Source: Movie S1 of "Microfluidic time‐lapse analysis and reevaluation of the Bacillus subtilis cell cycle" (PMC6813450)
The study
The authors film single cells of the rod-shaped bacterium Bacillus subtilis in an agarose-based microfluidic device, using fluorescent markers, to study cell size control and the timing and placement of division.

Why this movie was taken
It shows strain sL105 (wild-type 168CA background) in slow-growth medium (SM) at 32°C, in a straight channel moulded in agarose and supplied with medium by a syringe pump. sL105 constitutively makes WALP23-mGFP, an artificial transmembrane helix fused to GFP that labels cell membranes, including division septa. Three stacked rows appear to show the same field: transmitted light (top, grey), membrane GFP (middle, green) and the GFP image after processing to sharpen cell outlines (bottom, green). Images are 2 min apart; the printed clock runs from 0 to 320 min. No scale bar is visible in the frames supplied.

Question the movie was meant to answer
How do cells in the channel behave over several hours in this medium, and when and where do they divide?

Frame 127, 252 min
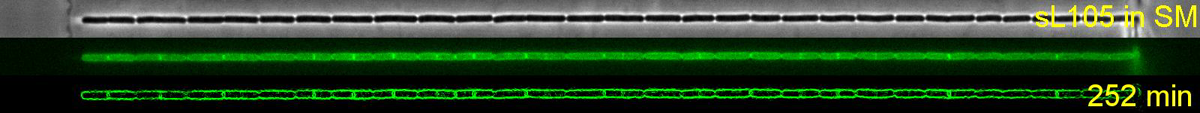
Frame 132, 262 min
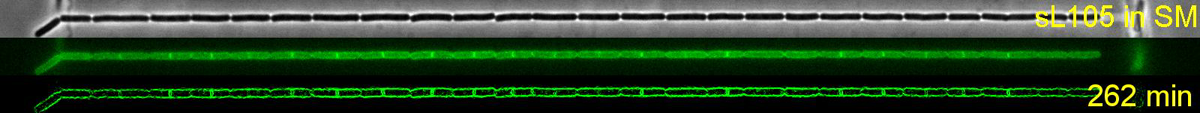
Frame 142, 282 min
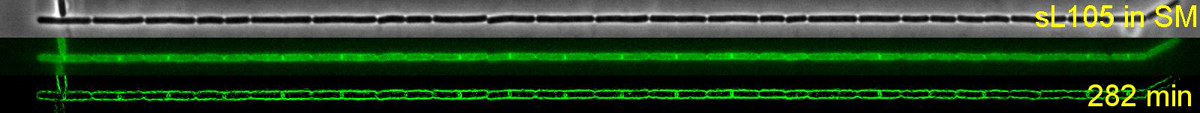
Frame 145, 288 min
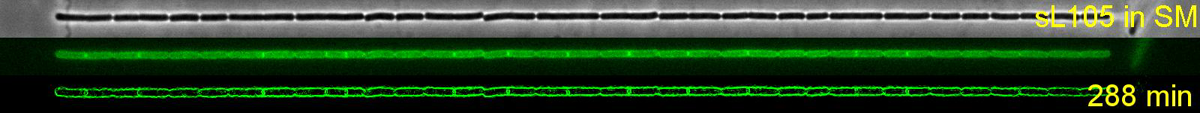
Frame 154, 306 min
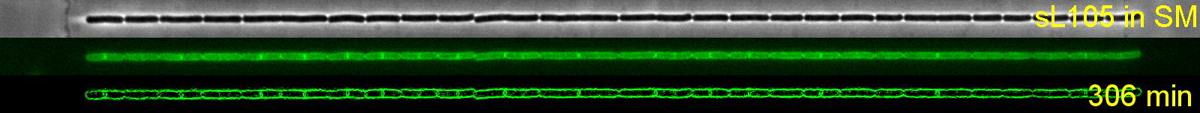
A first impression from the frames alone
One lineage keeps dividing on schedule but does not split its walls: a possible switch toward a chaining state. From the notes, this unit septates at about 240 min and both daughters septate again by 286-302 min. Its oldest cross-wall notches only at 316-320 min, 75-80 min after it appeared, against a usual 20-40 min. Neighbours in the same channel and medium split normally, and the unit's elongation looks normal. Septation and wall splitting are therefore uncoupled in one lineage, which argues against a shared medium effect. Established knowledge: B. subtilis populations mix separating cells, with high SigD and autolysins such as LytF, and chaining cells with low SigD. Laboratory 168 strains often carry an swrA mutation that favours low SigD. Inference: this unit may be a transient low-autolysin state lasting about one to one and a half generations. Random delay at a single cross-wall is the simpler alternative.

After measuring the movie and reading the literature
One slow-splitting bacterial cell unit, within normal spread
One stretch of dividing Bacillus keeps making internal cross-walls while its oldest wall splits later than any other tracked in its movie, but the splitting times form one broad spread, so this looks like its slow end rather than a switch to chain growth.

Bacillus subtilis divides in two steps: a membrane cross-wall closes first, and the shared wall is split later, so one smooth rod can contain several cells. The first reader picked one rod with three septa and proposed that its lineage had switched towards chain growth. The decisive test, a SigD or autolysin reporter, cannot be run on this movie.

The rod is real. Its central septum appears at 236 min and daughter septa at 282 and 296 min. The central wall is still not fully split at 320 min, over 84 min later: 1 of 34 septa followed that long, and the longest of 83. The rod elongates normally.

The details that suggested a switch are weaker. The outline was narrowing, unsteadily, from about 260 min and passed my standard cut-off at 292 min, not 316-320 min. The usual full split takes a median of 48 min; 20-40 min fits only the first shallow notch, median 26 min. Nine of 47 septa followed for an hour took at least that long. Ancestors split at 26, 50, 50 and 58 min and the sister at 66 min. The daughter septa were followed only 40 and 26 min, so slow splitting is shown for one septum and not for a lineage.

One log-normal fits the lags better than two. Leaving the unit out, it predicts a lag this long 28% of the time; a normal distribution predicts only 3.7%. The unit may therefore be a mild outlier, and I lowered my confidence.

Long delays recur elsewhere. In sL099 in the same medium, 2 of 36 septa took 84 min or more, and both daughter septa preceded the parent split in 20 of 39 cases. That is more than the 6 of 34 here (p=0.003), so the two movies are not equivalent. In fast medium, 17 of 28 unit snapshots held three or more septa, an unchecked automatic count.

The lineage test was mixed. Shallow-notch delays correlate between mother and daughter septa (0.34) and sisters (0.40) here, not between unrelated neighbours. Without the unit's family these fall to 0.27 and 0.30, and in sL099 to 0.05 and 0.10; only mother-daughter full splits correlate there. Channel position also matters for full splits.

The source paper already says separation is uncoupled from septation, prolonged and variable, with one example in Figure A1; Figures 2-6 and A3 do not plot the delay. The timing is seen; the cause is untested. The best reading is the slow tail of known variation.

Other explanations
1. Transient low-SigD/low-autolysin chaining state in one lineage (first reader), about 10%. For: longest lag; rank under a normal model; family correlation in S1. Against: one-component fit preferred; equally prolonged splitting (66-74 min) in 4 other septa, only one of them the unit's sister; wall already notching; shallow-notch correlation not reproduced in S3. Daughter septa were followed only 40 and 26 min, so the claimed failure to split is shown for 1 septum, not a lineage.
2. Graded family resemblance without a switch, about 25% as a contributor. For: S1 shallow notch, mother-daughter 0.34 (n=77, p=0.002), sisters 0.40 (n=34, p=0.011), unrelated neighbours -0.13 (n=324). Dropping the unit's family weakens it: 0.27 (n=71, p=0.023) and 0.30 (n=31, p=0.10). S1 full-split sisters 0.34 (p=0.021). S3 full-split mother-daughter 0.25 (n=85, p=0.006). Against: S1 full-split mother-daughter 0.11 (p=0.13); S3 shallow 0.05 (p=0.27) and sisters 0.10 (p=0.24); S3 full-split sisters -0.08. No correction for multiple tests.
3. Channel position or time, about 35% as a contributor. For: S1 full splits are slower near the stationary centre (Cox 0.44 per 100 px, z=2.6) and lags lengthen with time (z=-5.1 shallow, -2.4 full). Against: position is weak for the shallow notch (z=1.5); septum brightness rises during the movie, so the time trend may be technical.
4. Pure artefact, under 5%: the septum is clear in raw and processed GFP while neighbouring gaps are sharp in the same frames.
The contributor figures overlap with the best explanation and need not sum to 100%.

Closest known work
Nearest opened: PMC6813450, the source. Same strain and movie; it states that the septation-to-separation delay is long and varies between cells, and shows one case. Left as new here: a censored lag distribution (83 septa in S1, 97 in S3) and an unreplicated family correlation, both descriptive.
PMC6123443 (opened by passages): B. subtilis in microfluidics, single cells switching hag and tapA expression in real time. Same: the kind of cell state the first reader invoked. Differs: transcription reporters in LB at 37C; no septum-to-split timing in the passages read.
Not opened: PMC6282208 (commentary) and PMC4999543 (fast mechanical daughter separation contrasted with gradual enzymatic splitting in several rod-shaped bacteria, abstract opening). PMC1315393, recalled as the classic SigD chaining paper, is not in the collection, so that link is established knowledge only.

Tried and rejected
A separate slow mode: rejected by BIC for S1 (both measures) and S3 full split; the S3 shallow-notch fit failed numerically and gives no evidence. Outlier test: log-normal 28%, normal 3.7%, so undecided. Threshold scan: the unit ranks slowest or nearly so except at the lowest cut-off. Slower elongation: no. Lineage correlation adjusted for time, position and censoring with an unrelated-neighbour control: positive in S1, inconsistent in S3; weaker without the unit's family. The raw lag-versus-distance correlation (-0.49) was replaced by Cox fits because exit from view truncates long lags. Septum-to-split lags were not timed in S2, whose bright-field contrast differs. Repeating with a SigD reporter or forced lytF needs a new experiment.

